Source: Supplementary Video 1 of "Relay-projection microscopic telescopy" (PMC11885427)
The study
The authors test an indirect imaging method. Laser light passing through an object casts a diffraction pattern (spatial power spectrum) on a white screen, a camera photographs the screen, and a phase retrieval algorithm computes the object image from each single shot.

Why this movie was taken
To try the method on moving, unlabelled animals. Three live cyclops are in a micro culture dish (0.5 mm deep, 6 mm across), 1080.5 mm from the screen, under 532 nm laser light. Single panel: greyscale reconstruction without stain or fluorescent marker, in a circular field 3.3 mm in diameter. Captured at 40 frames per second, played at 0.25× speed; clock in ms at lower left. Cyan scale bar 100 µm.

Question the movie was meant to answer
What body structures and movements of the live animals can be made out in the reconstructed sequence?

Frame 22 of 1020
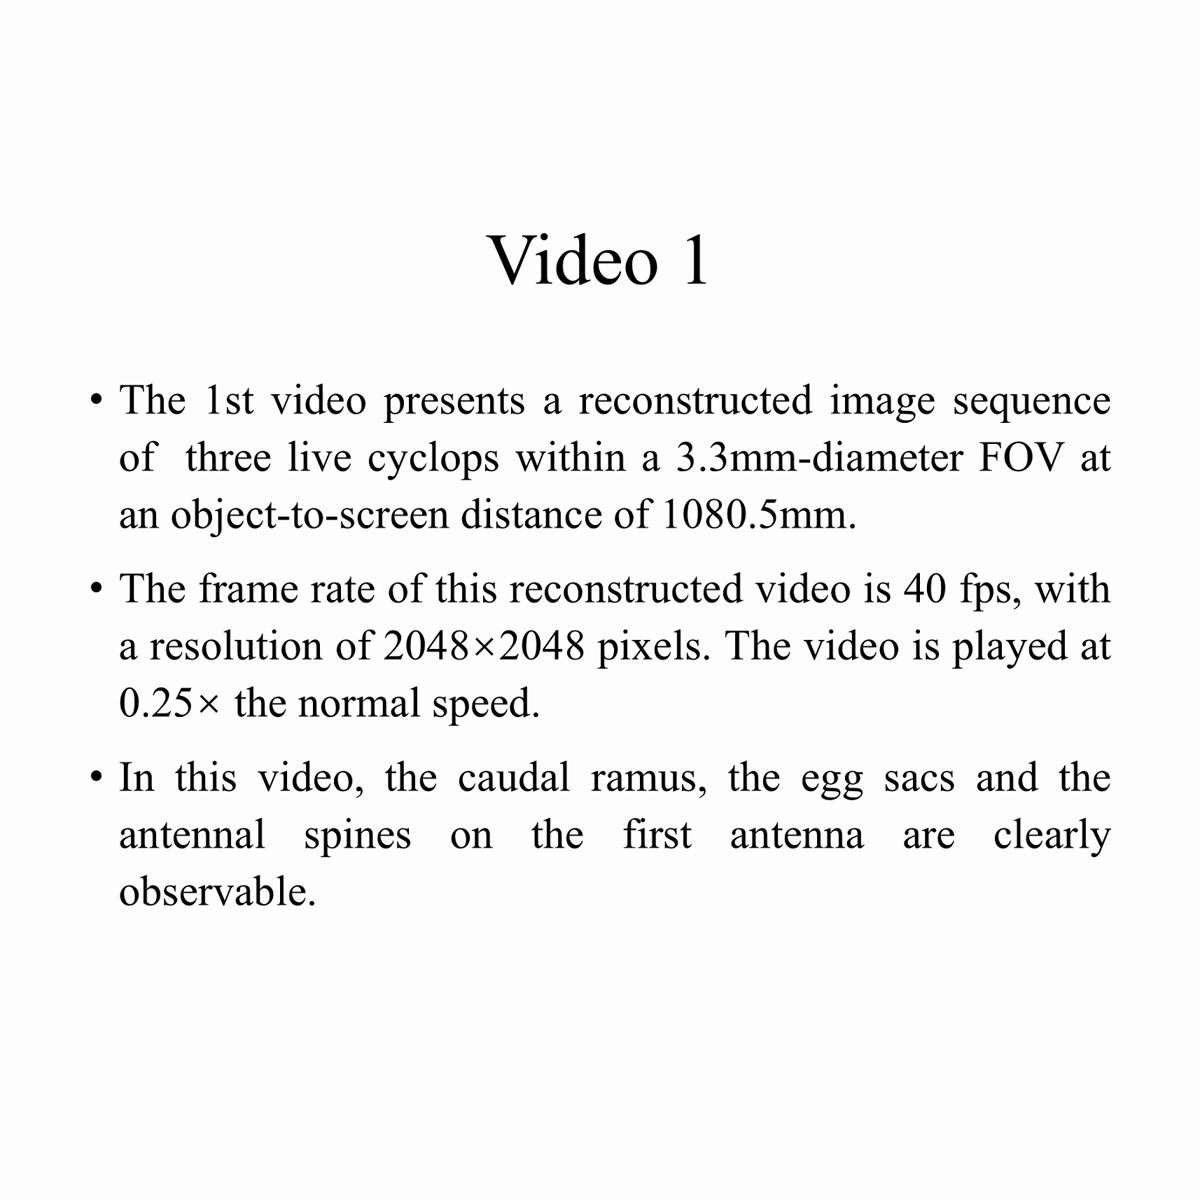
Cyclops are small freshwater copepods, and in these animals a broad front body (prosome) carries the single eye, first antennae, mouthparts and paired swimming legs. A narrow, flexible urosome trails behind and ends in two caudal rami tipped with long setae. In cyclopoids generally, the legs beat backward in rapid sequence to produce short hops. The first antennae bear setae that sense water movement and chemicals, and they fold back during a jump to reduce drag. Females carry fertilised eggs in paired sacs beside the urosome until nauplii hatch.

The three animals are unlabelled, so their cuticle, gut contents and yolky eggs must provide the contrast by absorbing, scattering or delaying the light. The 0.5 mm deep dish probably keeps them fairly flat and limits their swimming. One image every 25 ms should follow turning and body flexing, but single leg strokes in a jump, which last only milliseconds in other copepods, will probably be blurred or missed.

No animal is visible yet, so their posture and activity are unknown. The opening card says that the caudal ramus, egg sacs and antennal spines can be seen; if so, at least one animal is an egg-bearing adult female.

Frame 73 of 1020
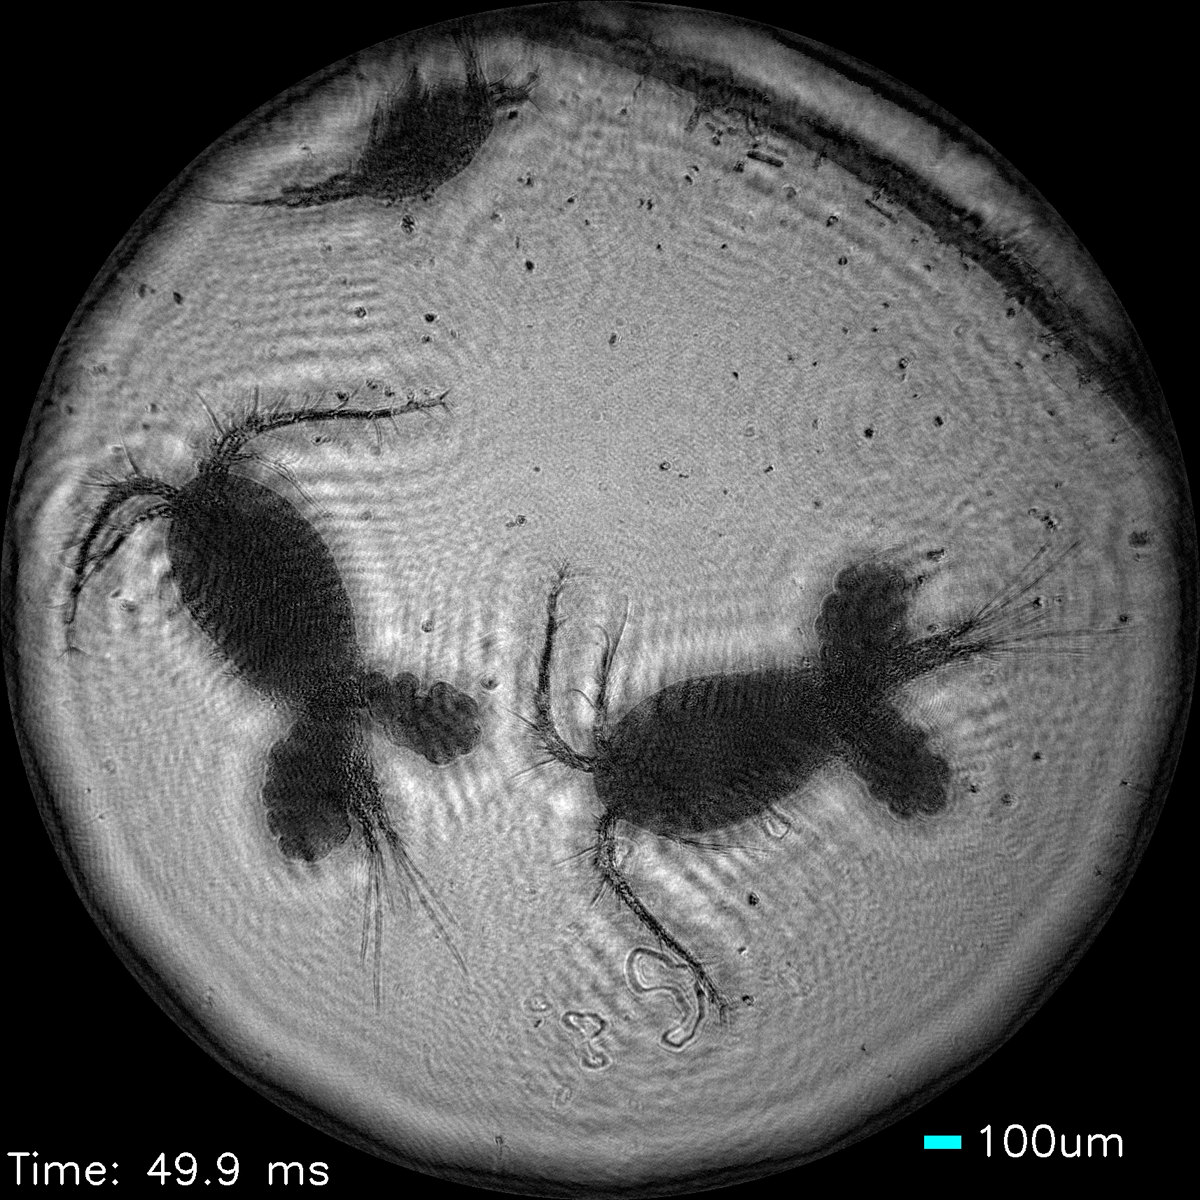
Two of the three cyclops are egg-bearing adult females, confirming what the opening card suggested. Each carries paired sacs, splayed out from the urosome just behind the prosome, and their scalloped edges are the rounded outlines of individual packed eggs. In cyclopoids, sacs like these hold the embryos until nauplii hatch, at the cost of extra drag.

Both females hold their first antennae away from the body rather than folded back, so neither is in the streamlined jump posture. The setae along them are spread into the water, where they can probably sense flow and chemicals. The shorter, curved appendage beside the lower female's head is probably a second antenna. Caudal setae fan out behind both urosomes.

The prosomes block too much light for gut or ovary to be seen. The third animal, at the field edge, is probably lying on its side with its limbs projecting; no egg sacs are evident, so its sex is unclear. This first view gives posture, not yet movement.

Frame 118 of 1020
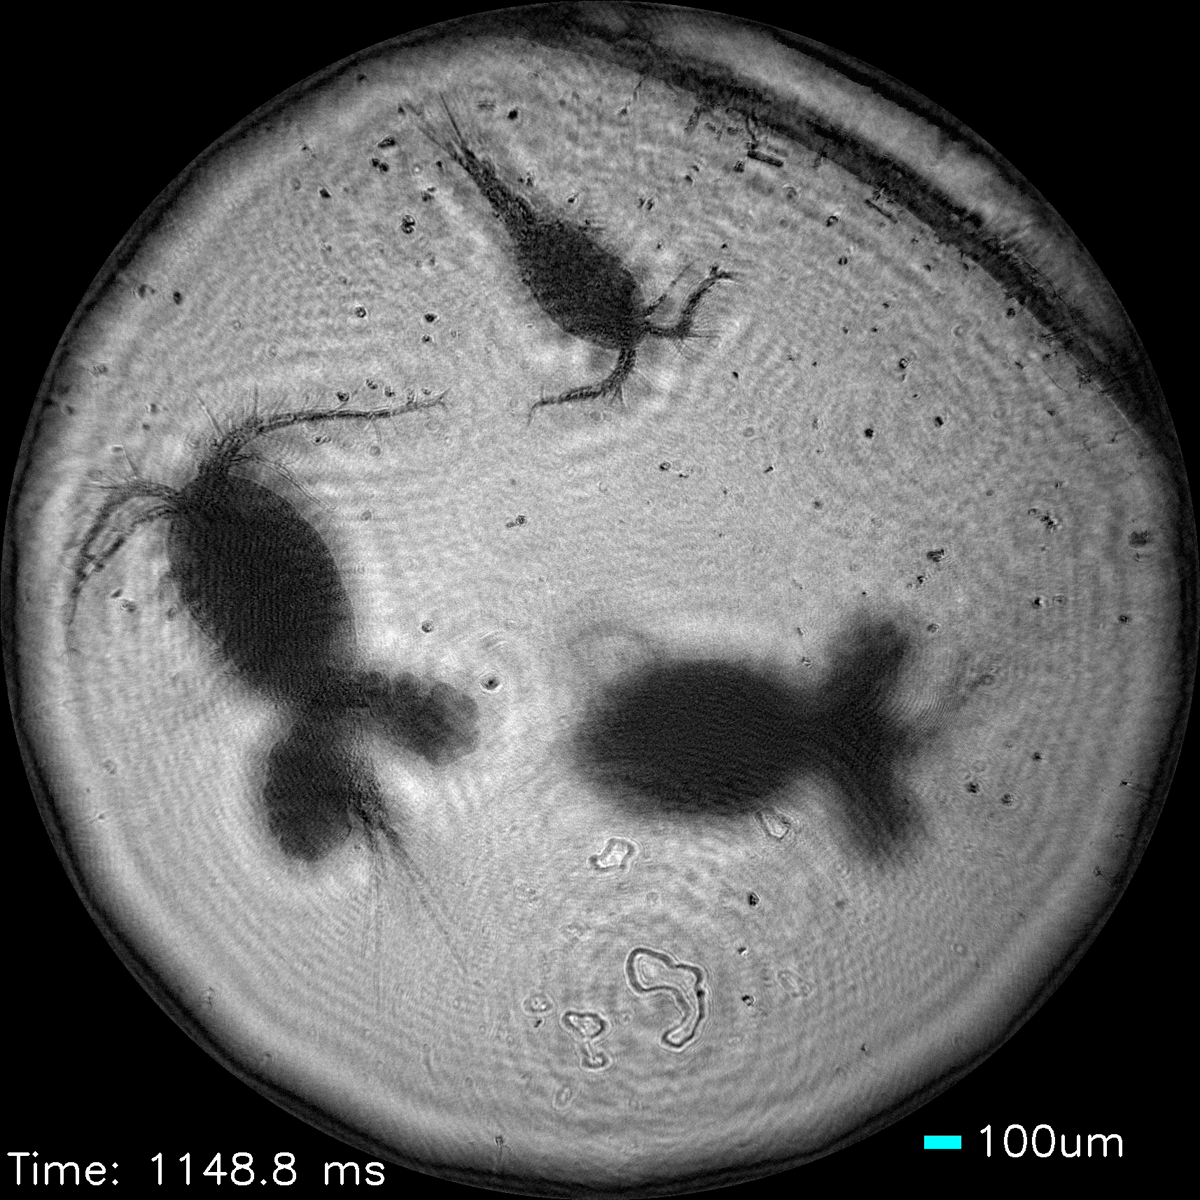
The smallest cyclops moves in short hops with pauses between them, while both egg-bearing females hold still for the first second. It leaves its sideways pose at the edge within 200 ms, advances about another 0.3 mm, then rests with both first antennae spread for roughly half a second. Between 999 and 1049 ms it turns its head about 50° toward the females. Swimming-leg strokes probably power these jumps, but none is resolved.

The females move after it, one by one. Both are still unchanged when the small animal has finished turning. By 1099 ms the lower female has begun to swing her axis, drawing her antennae in, and she keeps turning and blurring to 1149 ms, as at the start of a jump or a change of depth. The other female shifts and softens only slightly by then. This order fits a water disturbance or other cue passing from the small animal to its neighbours, although three animals starting within 150 ms could still be coincidence.

Now seen with both sides exposed, the small animal has no egg sacs. Its size and sharply bent first antennae suggest a male, since cyclopoid males have hinged antennae for grasping females; a juvenile remains possible.

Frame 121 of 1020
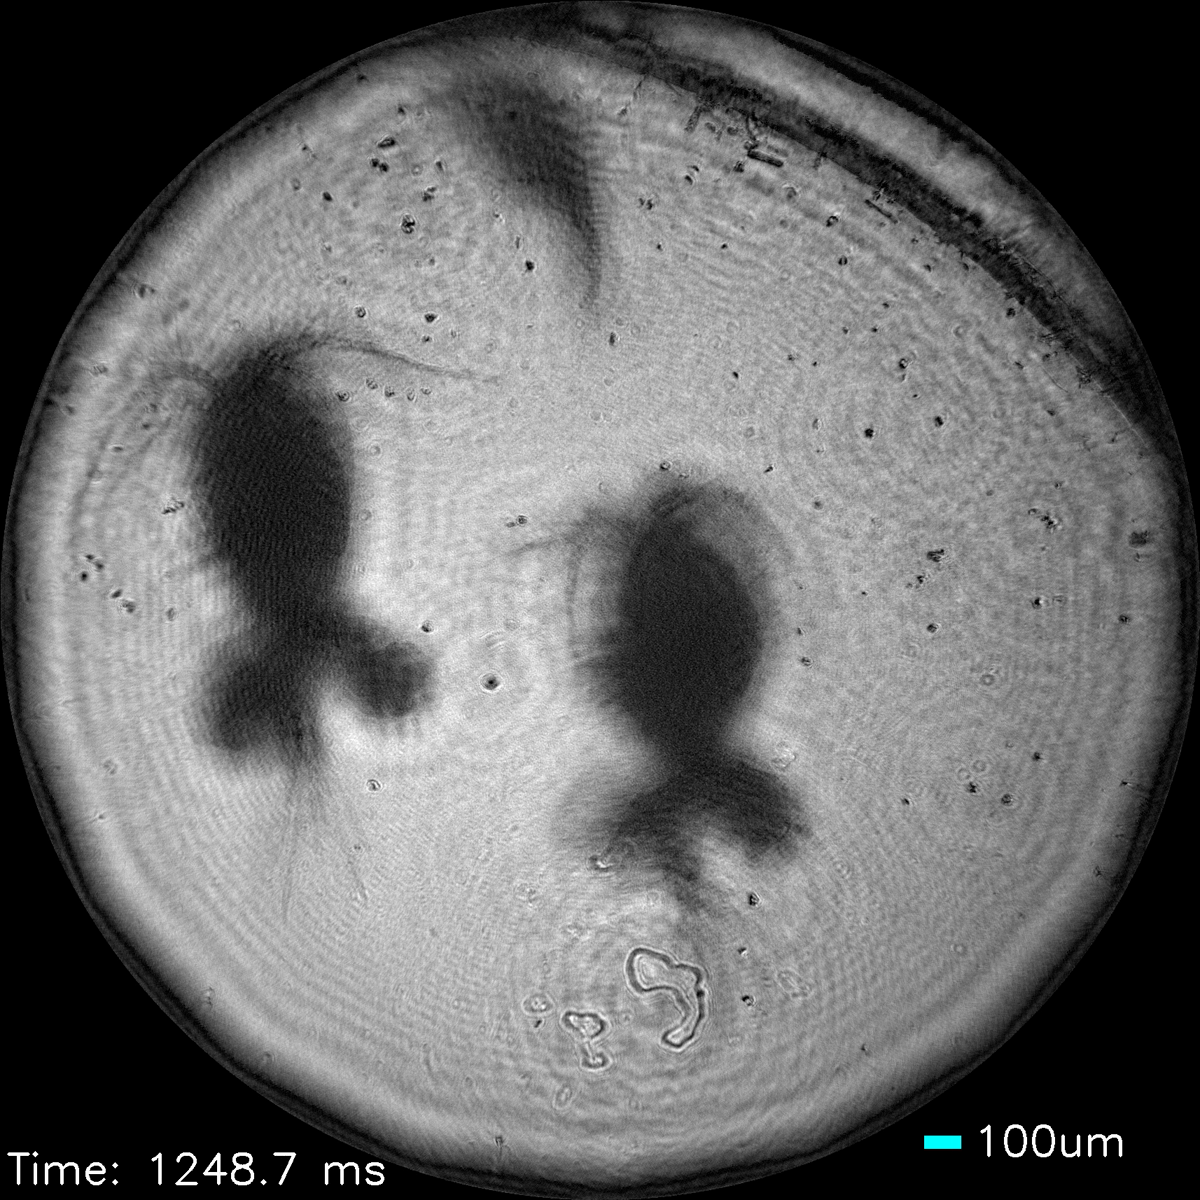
All three cyclops are now jumping or turning within the same 100 ms, so the burst that began with the small animal and the lower female has spread to the other female. The small animal first advances about 0.4 mm, head toward the lower female and first antennae spread. Within the next 50 ms it reverses by almost 180° and reaches the field edge, about 0.7 mm away. Its blurred outline and lost antennae suggest an escape-like jump, with antennae perhaps folded back. The females' movements may have triggered it through flow-sensitive setae, but chance encounter or failed mate approach also fit.

The lower female pivots about 90° in this time. Halfway through, her body bends and her egg sacs swing behind, so flexing at the prosome–urosome joint probably helps steer. The other female jumps 0.3–0.4 mm headfirst, her antennae disappearing, then stops and shows them spread again, as after a folded-antenna power stroke.

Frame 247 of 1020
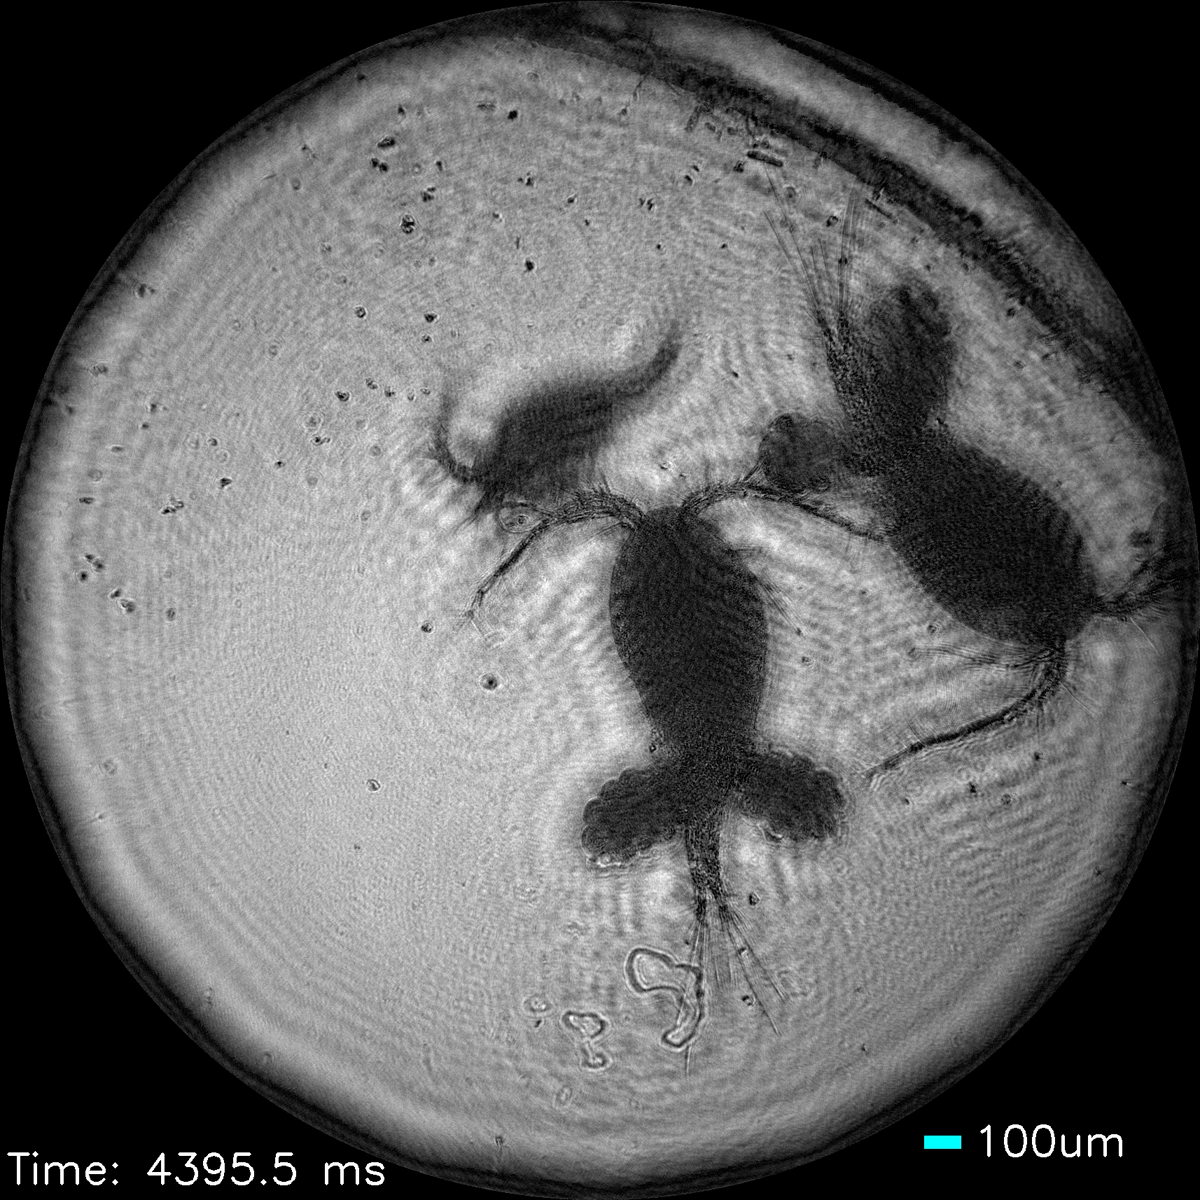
The two females come to rest at very different times, while the small animal makes repeated short visits to them. The lower female has stopped by 1299 ms and holds the same pose for over 3 s. The other female makes one more hop of about 0.25 mm, which brings her head close to the small animal at the field edge, and pauses for about a quarter of a second. From 1698 ms she bends, turns and swims almost without a break along an arc, ending nearly 2 mm away by 2248 ms with her head turned roughly 130°. Both animals move together at 2048 ms: the small one reappears beside her swinging urosome, which fits mutual disturbance. Resting females spread their first antennae, probably sensing flow.

The small animal's bent, stout antennae strengthen the male interpretation. Between 2747 and 2847 ms it jumps about 0.5 mm to lie on its side between the females, swimming legs projecting. The far female starts to pivot, by about 15°, just before and during this arrival, then stays put. After some 600 ms it advances against her egg sacs and remains there for about 700 ms without any visible response, then reverses within 100 ms, so that by 4396 ms its head lies beside the lower female's antenna.

This could be mate searching, but overlap in projection does not prove contact, and no lasting grasp appears. A brief shift is the only possible reaction to the visits, so proximity alone does not reliably trigger escape.

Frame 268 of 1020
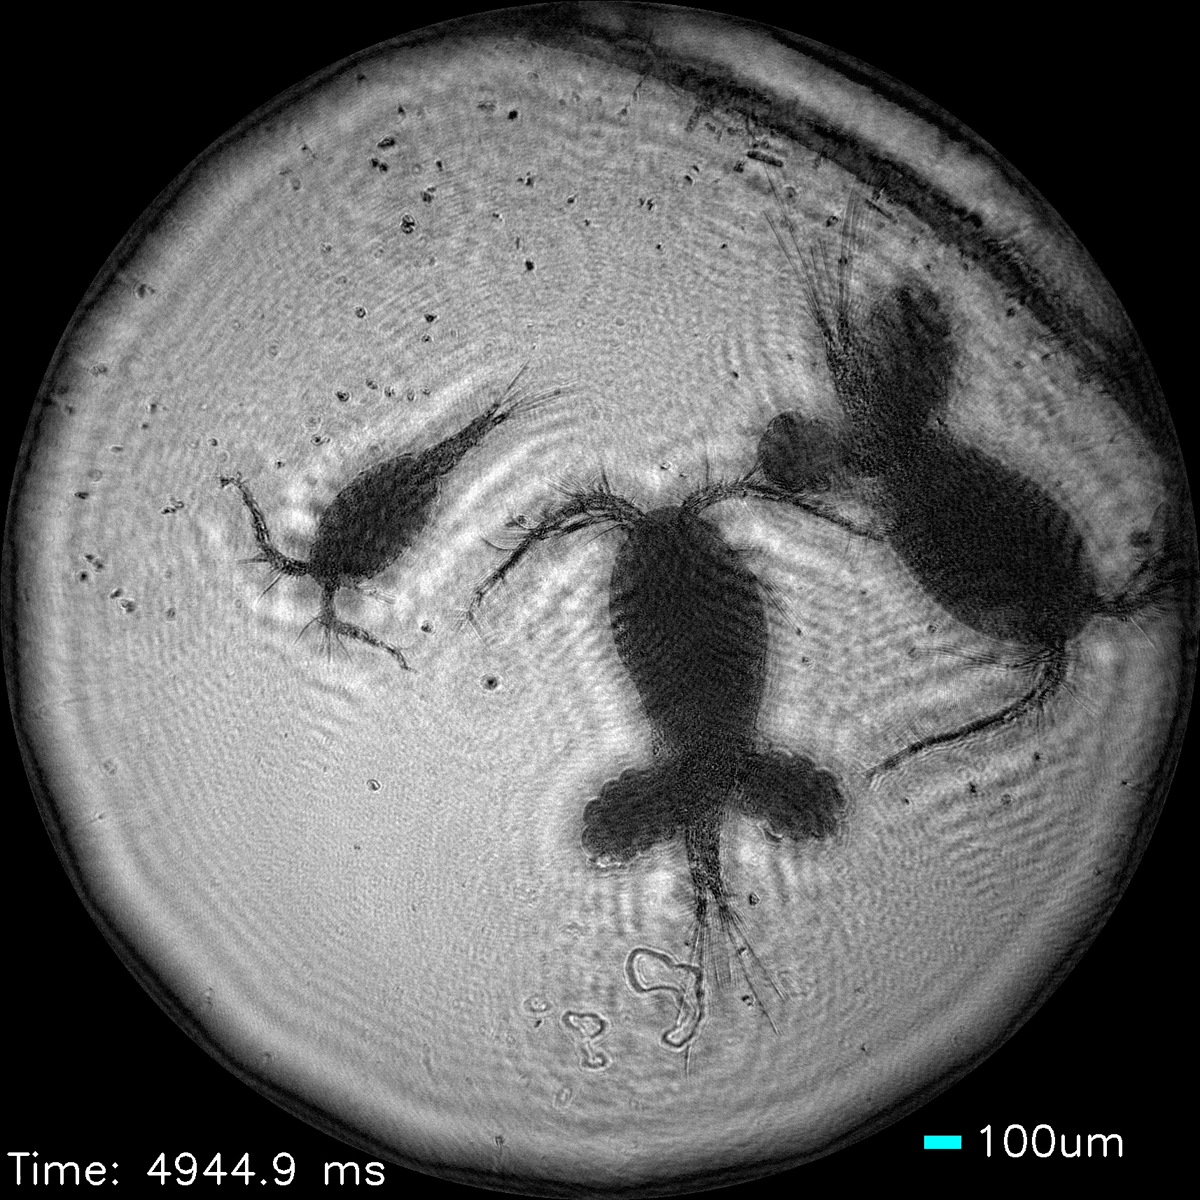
The small animal, probably a male, breaks off its visit with two short hops and is no longer overlapping either female. By 4495 ms it has moved about 0.3 mm headfirst past the lower female's antenna, its curved urosome now straight. It pauses for at least 50 ms, then by 4645 ms has moved nearly 0.2 mm more and turned about 20°. Blur there and one faint, foreshortened first antenna suggest it was caught moving or tilting. By 4745 ms the antennae are spread again, and only slow drift follows, probably passive coasting or sinking between leg strokes.

At rest, both first antennae show a matching sharp bend, as expected of the paired grasping antennae of cyclopoid males. They remain open and held no female in these views, so this looks more like searching or chance passage than mating. Both females stay still throughout, so his departure was not prompted by any visible move of theirs.

